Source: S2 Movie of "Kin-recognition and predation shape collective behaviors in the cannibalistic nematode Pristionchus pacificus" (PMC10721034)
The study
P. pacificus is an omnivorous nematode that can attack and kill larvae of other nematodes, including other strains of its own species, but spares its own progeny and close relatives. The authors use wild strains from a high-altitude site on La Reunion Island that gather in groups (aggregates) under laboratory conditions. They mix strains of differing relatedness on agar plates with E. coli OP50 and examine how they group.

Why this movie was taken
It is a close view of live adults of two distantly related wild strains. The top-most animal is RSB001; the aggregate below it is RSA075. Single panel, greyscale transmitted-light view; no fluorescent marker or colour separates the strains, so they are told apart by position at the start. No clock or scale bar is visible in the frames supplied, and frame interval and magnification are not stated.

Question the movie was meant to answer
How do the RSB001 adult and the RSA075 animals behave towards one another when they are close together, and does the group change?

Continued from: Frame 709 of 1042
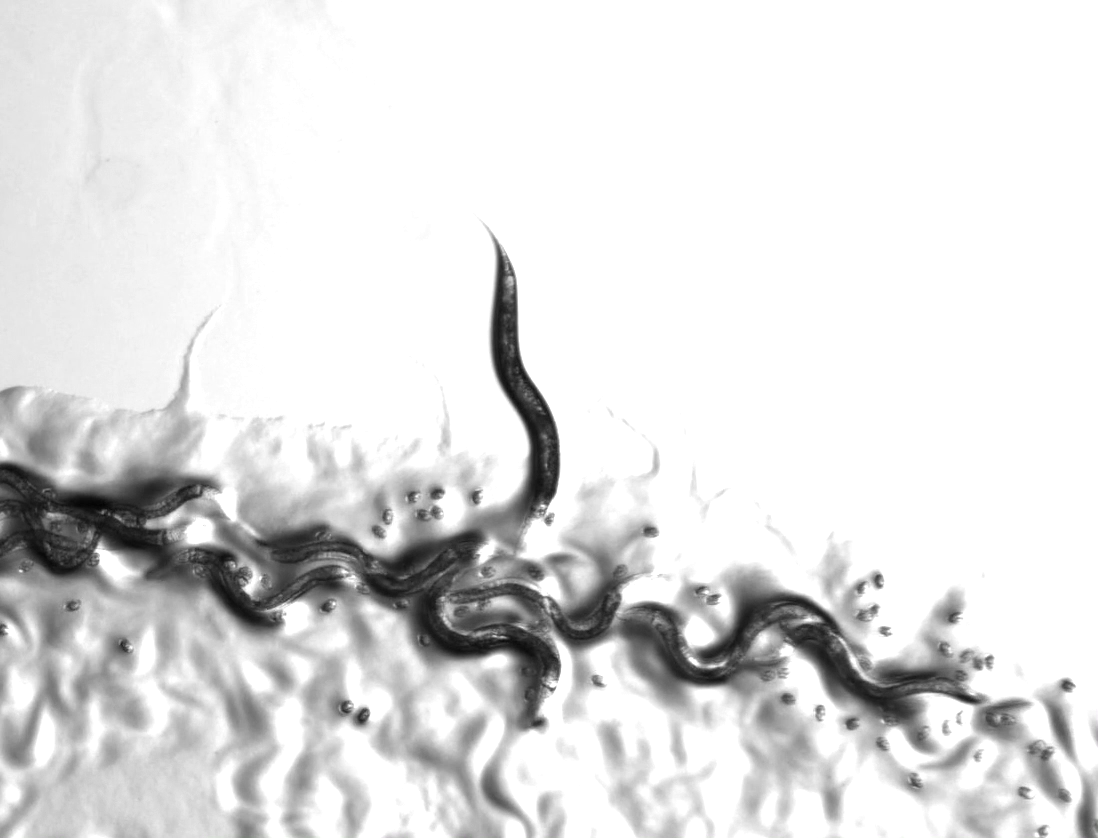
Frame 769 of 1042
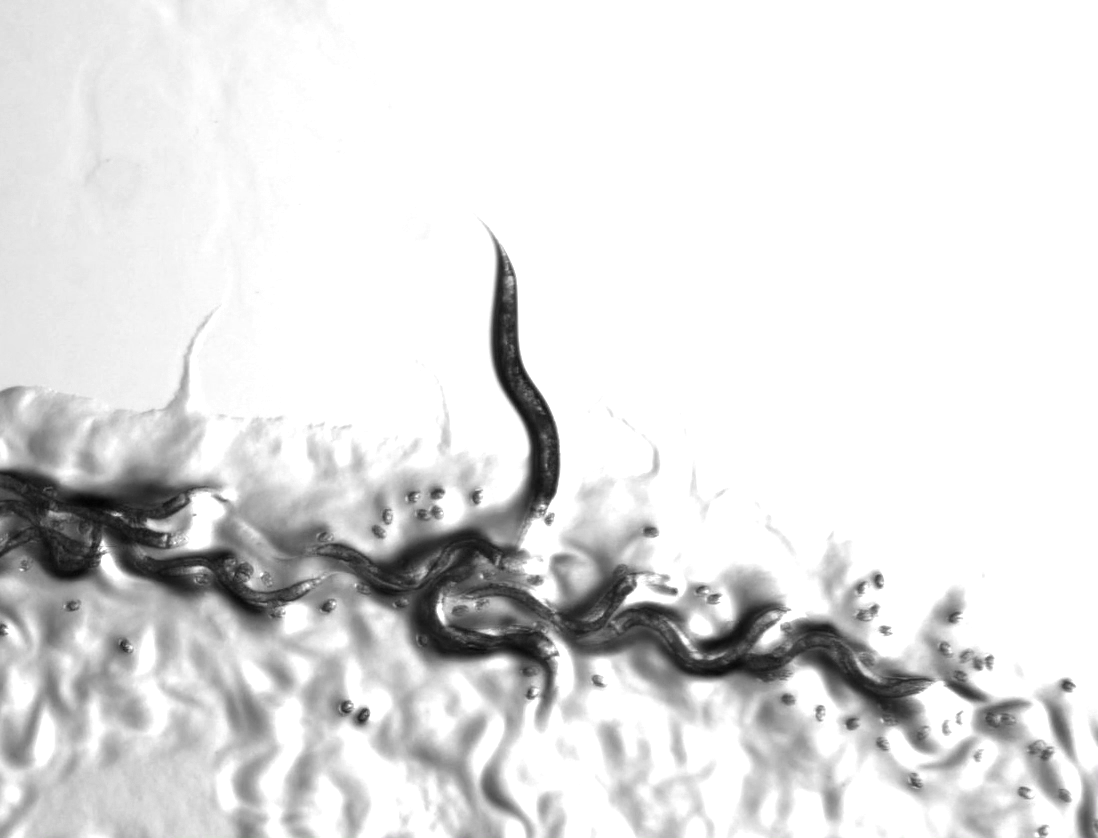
The RSA075 group has swapped one neighbour for another. The outstretched worm completes its departure: its tapered tail pulls free of the bundle as its body slides into the neighbouring clump, leaving a small gap. The newcomer that was lying along it stays, and its clear front slides among the eggs directly beneath RSB001's nose, where the two probably touch. On the opposite side, the leading clump worm closes the remaining space and runs flank to flank into the bundle, while the worm behind slides up along its rear.

Late in the interval, the RSA075 inner end draws back, leaving what looks like a pale track, while another end beside the arriving worm stretches outward. Both ends have the clear front and pharynx-like band of a head, so they probably belong to two animals: one backing away from the lawn, the other reaching toward the arrivals. Contact inside the crowd could trigger the reversal, since nematodes commonly back away from touch to the head, but spontaneous reversal fits equally.

RSB001 remains still, with no visible bite or recoil despite a worm at its nose. Turnover therefore continues while the group persists; border-following still cannot be separated from attraction.

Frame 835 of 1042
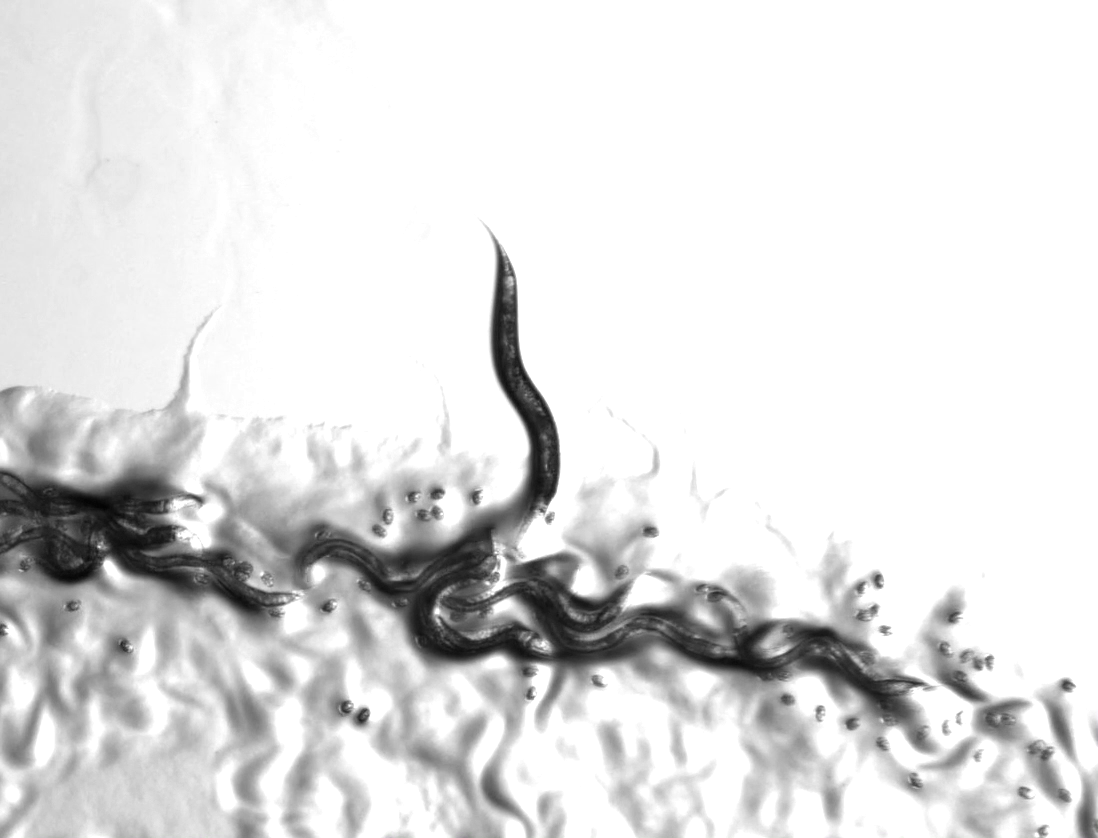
The RSA075 group is tightening again as members draw in and an arriving worm slides deeper among them. The inner end keeps withdrawing from the lawn, leaving an empty pale track, and stops with its blunt, pale tip against a companion, so the retreat begun earlier ends in contact rather than departure. The leading worm from the nearest clump, its pharynx-like band marking the head end, pushes head-first beneath the middle bodies; late in the interval a front, probably this worm's, lifts over them toward RSB001.

The newcomer's clear front first swings from side to side directly under RSB001's nose, then pulls back quickly late in the interval. On the bundle's opposite side a thin end pushes outward and hooks over, so the newcomer is probably reversing. This is the clearest withdrawal near RSB001's nose so far. Touch or chemical cues from RSB001 could provoke it, and so could an unresolved bite or contact with the worm pushing in beneath. RSB001's own head and neck stay still, no strike is seen, and spontaneous reversals are common in crawling nematodes.

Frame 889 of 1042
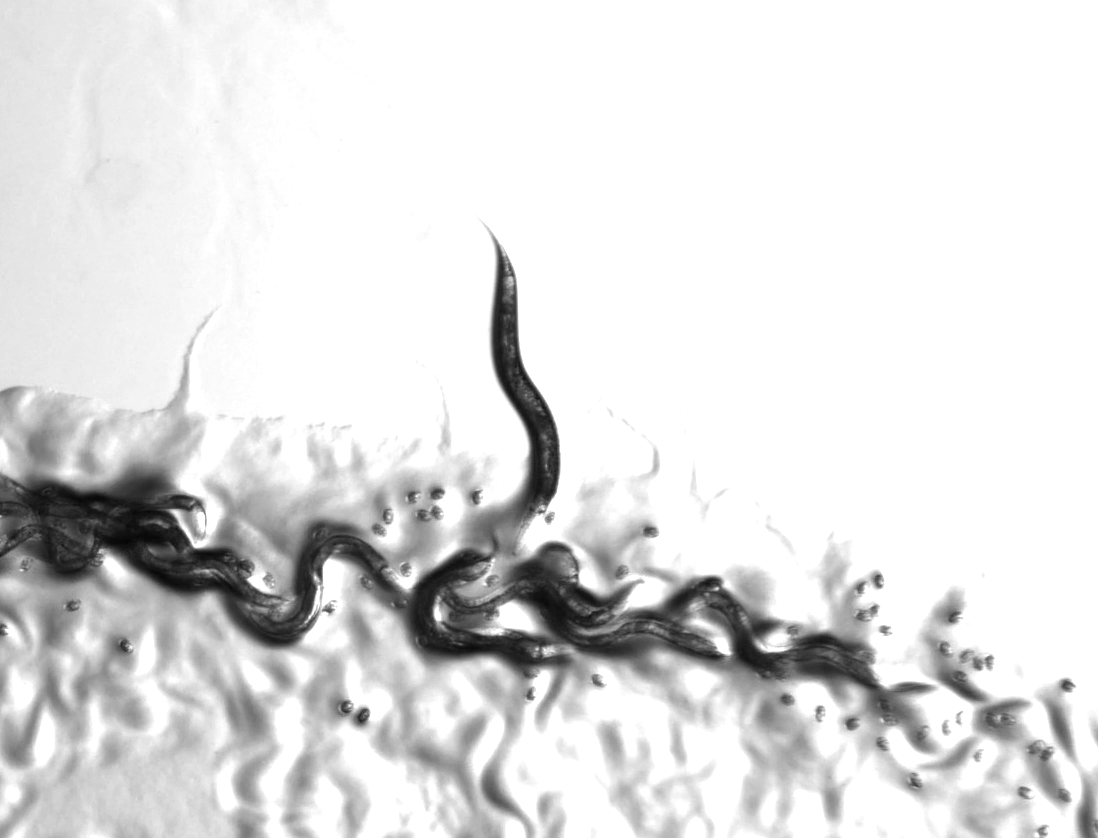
The newcomer that reached RSB001's nose now appears to back out of the RSA075 group and rejoin the clump it came from, so its transfer has not lasted. Its thin end hooks down, meets the clump's outstretched worm and slides along its flank, quickly at first and then slowly. Meanwhile, its other end, paler and blunter, slips out of the bundle and comes to rest just short of it. A thin end leading and a blunt end trailing suggest a long reversal, with the body-wall bending wave running backwards.

Avoidance of RSB001 is possible, but a touch inside the crowd or a spontaneous reversal could do the same. Another worm moves the opposite way: a front that had lifted over the bundle, with a band like the base of a pharynx, rises and curls over just beside RSB001's nose. It is probably the head of the worm that joined from the other clump, so nearness to RSB001 does not repel everyone. RSB001 never moves, and no bite is seen.

The bundle itself persists, and its inner end edges back into the lawn.

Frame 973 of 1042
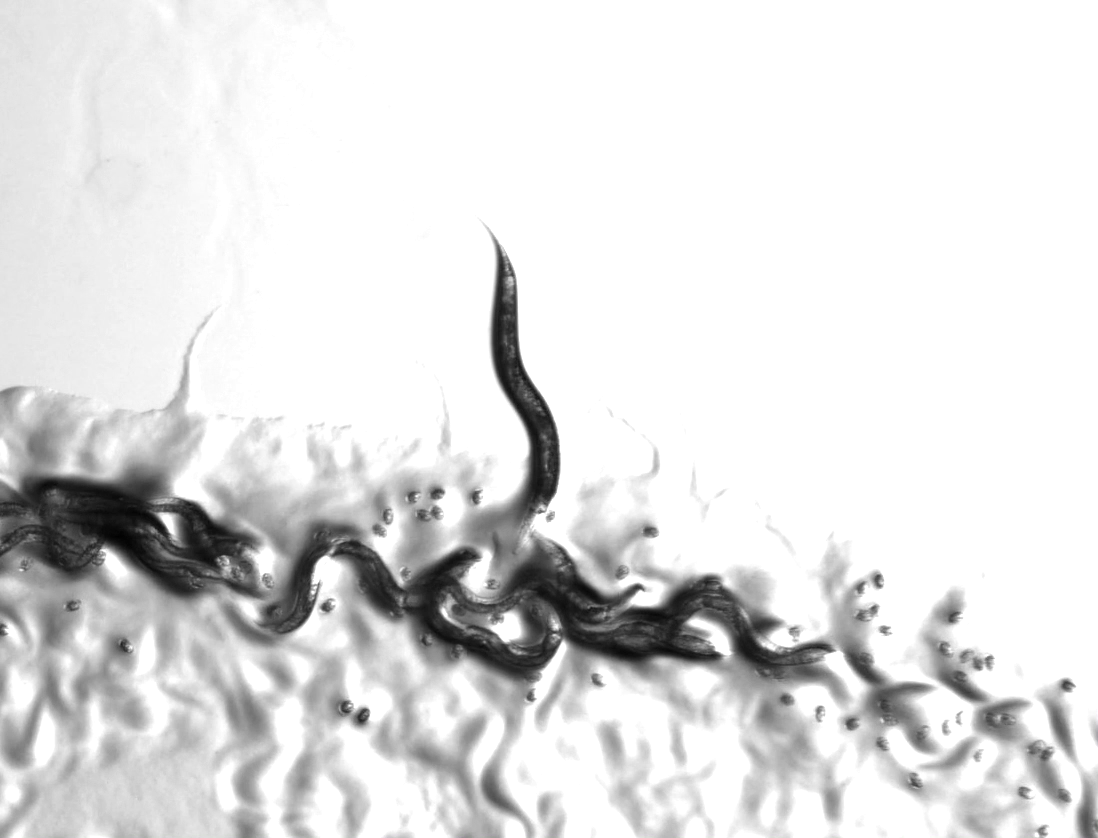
An animal of the RSA075 group now reaches RSB001. The worm whose front had curled up beside RSB001 flicks its tip toward RSB001's neck early in the interval, then uncurls and, by the later part, lies with its front against or almost against that neck. The pharynx-like band behind its clear tip marks this as a head, so it is probably sampling RSB001 by touch and chemicals; a bite is conceivable but not resolved. Its strain is uncertain, since it probably came from a neighbouring clump. RSB001 does not react visibly.

The group is also closing up, and the visitor that backed out is returning. Its blunt end, probably the head, hovers at the bundle's edge, then nudges in among the bodies. Late in the interval, its thin rear draws free of the neighbouring clump as that clump's worm withdraws, opening a gap. A reversal followed by renewed forward crawling weakens lasting avoidance of RSB001 as the explanation. The bundle's inner end stops advancing into the lawn and curls up until it meets its companions, nearly closing a ring. At the opposite end, a worm draws steadily inward, leaving a bare track. Touch and surface chemicals probably help restore contact, although shared border-seeking remains possible.

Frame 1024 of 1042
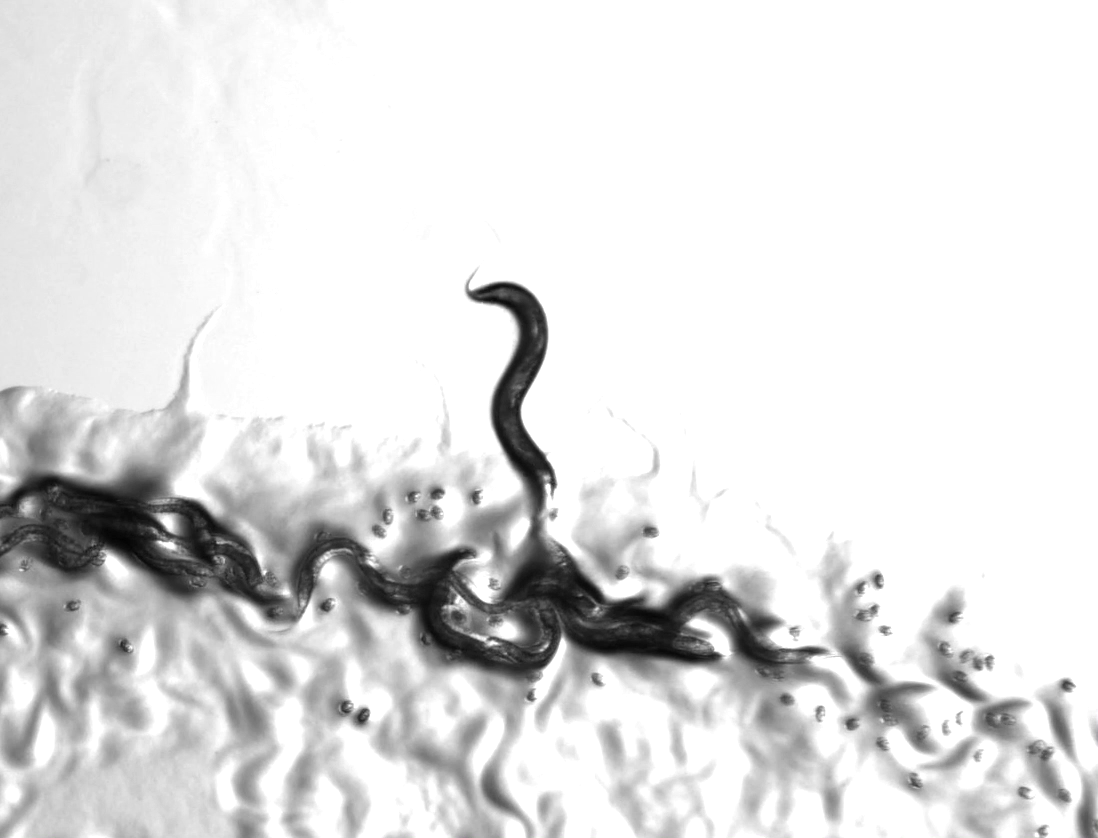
RSB001 reverses away from the RSA075 group soon after a worm's head came to rest against its neck. The change starts gently: early in the interval its nose begins to slide back through the film while its trunk bends deepen slightly. Late on it bends its tail and rapidly hooks it over, deepening the curves along its body, and its clear head is drawn back from the bundle to the level of the egg, trailing a dark strand of fluid. Backward crawling in nematodes starts with bends at the tail, so this is probably an active withdrawal. Touch, chemical cues or an unresolved bite from the neighbouring head could have triggered it, as could a spontaneous reversal; the order of events is clear, the cause is not. RSB001's earlier stillness was therefore not lasting incapacity.

The RSA075 animals do not scatter or pursue. The head that met RSB001 stays in place, a thin tail on the bundle's far side draws in, the ring stays nearly closed, and the returning visitor slides deeper into the bundle. A neighbouring-clump worm reaches toward its tapering tail, narrowing the gap again.

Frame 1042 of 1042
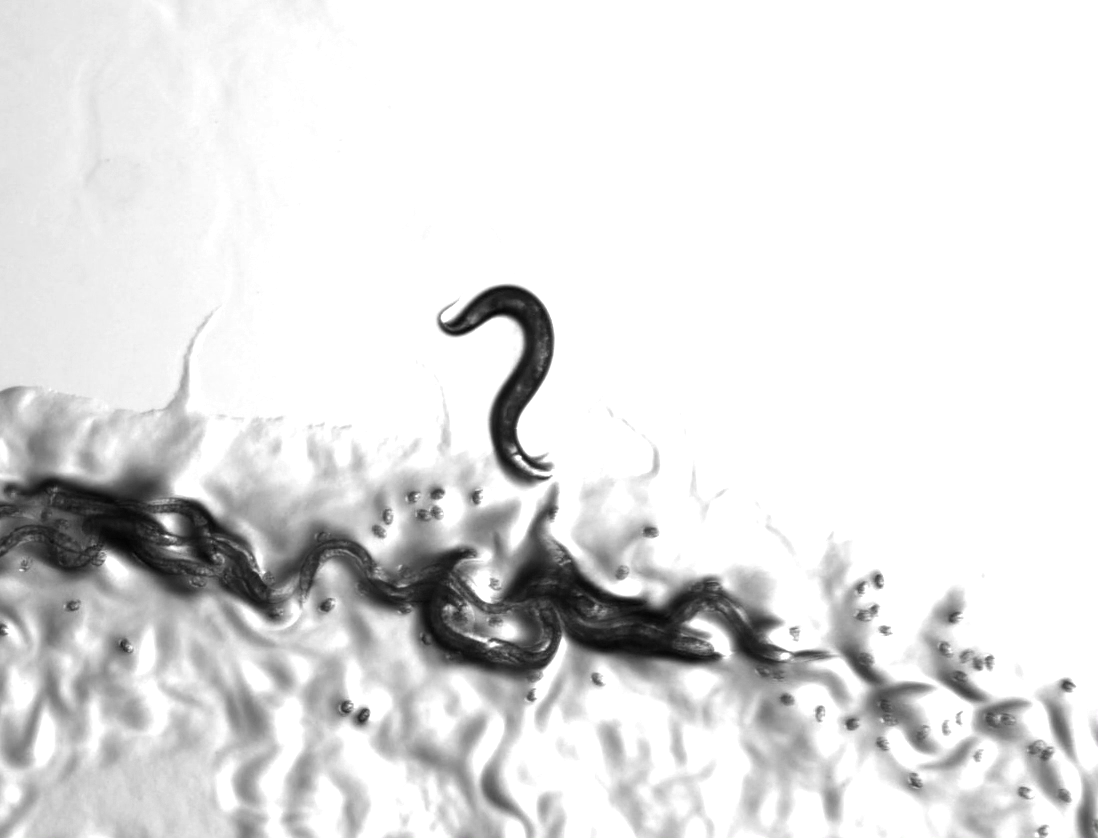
RSB001 completes its withdrawal, backing its head off the RSA075 group and ending the movie as a separate animal. Its tail curls over more deeply while its front slides back past the egg, as expected when body-wall muscle runs the bending wave in reverse. The head draws a strand of fluid or lawn film out of the bundle; by mid-interval the head bends sideways and the strand gives way, leaving a pointed ridge with the egg caught in it. The film therefore linked the animals physically but did not hold RSB001 for good. The retreat then slows almost to a stop.

The RSA075 bundle keeps its nearly closed ring and neither follows nor scatters, so its cohesion does not depend on RSB001's presence. Touch from the worm at its neck, chemical cues or an unresolved bite could have triggered the reversal, but nematodes also reverse spontaneously. The sequence fits two strains staying apart, yet one late withdrawal after long closeness cannot establish strain-specific avoidance.

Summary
*Pristionchus* adults at a bacterial lawn border crawl by dorsoventral bending and sense touch and chemicals, mainly at the head. Their groups persist by continual sliding and regrouping rather than fixed membership. At frame 1, the RSA075 animals lie flank to flank while RSB001 lies alone, its head near an egg and the bundle. RSB001 swings its head and creeps forward by about an eighth of its body length until about frame 270, taking its clear head past the egg to the bundle. It then stays still, nose at the group, until about frame 980. The bundle loosens through frames 112–391 as one worm extends along the border. A neighbouring worm aligns with it (493–628), and exchanges follow: the extended worm leaves (about 769), an animal from the opposite clump joins, and the first newcomer backs out from under RSB001's nose (835–889), then nudges back in (973). Another worm's head meets RSB001's neck by about frame 960; RSB001 begins to withdraw soon after, reverses quickly around 1013–1024, and is free by frame 1042. Formerly separate clumps end as a nearly continuous chain, probably through attraction to other worms, border-seeking or both. With no clock and many repeated frames, true speeds are unknown.

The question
The movie answers partly. RSB001 approaches the RSA075 group, rests with its nose at or nearly at it, and neither visibly bites nor slides in flank to flank (frames 307, 391, 628, 889). It reverses away only after a worm from the group reaches its neck (973–1042); that worm probably joined from a neighbouring clump, so its strain is uncertain. The group does change: it loosens, exchanges members with neighbouring clumps and ends compact and linked to them (391, 628, 889, 1042). Several bodies leave the spot under RSB001's nose (about 270, 620 and 830), which could reflect touch, chemicals or unresolved bites. But similar turnover occurs in clumps away from it, one body stays below the nose for a long time (307–595), and the group outlasts its departure. This fits strains remaining separate, but in the companion movie of the same two strains, stained animals of both do touch in mixed clumps at the lawn border. One animal, unmarked newcomers and no same-strain control cannot establish strain-specific avoidance.

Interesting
1. Clumps join into a chain along the lawn border (889, 1042) while worms move between them. Groups may be open, held by contact, oxygen preference or shared tracks. The joining is clear; its cause and individual identities are not. Strain-specific fluorescent labels, tracking and altered oxygen would separate these explanations.

2. RSB001 stays motionless with its nose at the bundle for most of the movie (about 290–980), then reverses after a head meets its neck (973–1024). The stillness could be feeding, prolonged contact, quiescence or trapping by fluid; the reversal could be a response to touch or a bite, or spontaneous. Stillness and the order of events are well supported, their meaning is not. Touching RSB001's neck with a probe, presenting own-strain or other-strain heads, and imaging pharyngeal pumping and tooth movements at high magnification would help.

3. As RSB001 leaves, a strand of film stretches from its head and parts, leaving a pointed ridge on the bundle (1024–1042). A fluid or lawn film may physically link neighbours and hinder departure. Confidence is good for a film, low for any effect. Varying surface moisture and comparing departure speeds, with dye in the film, would test it.

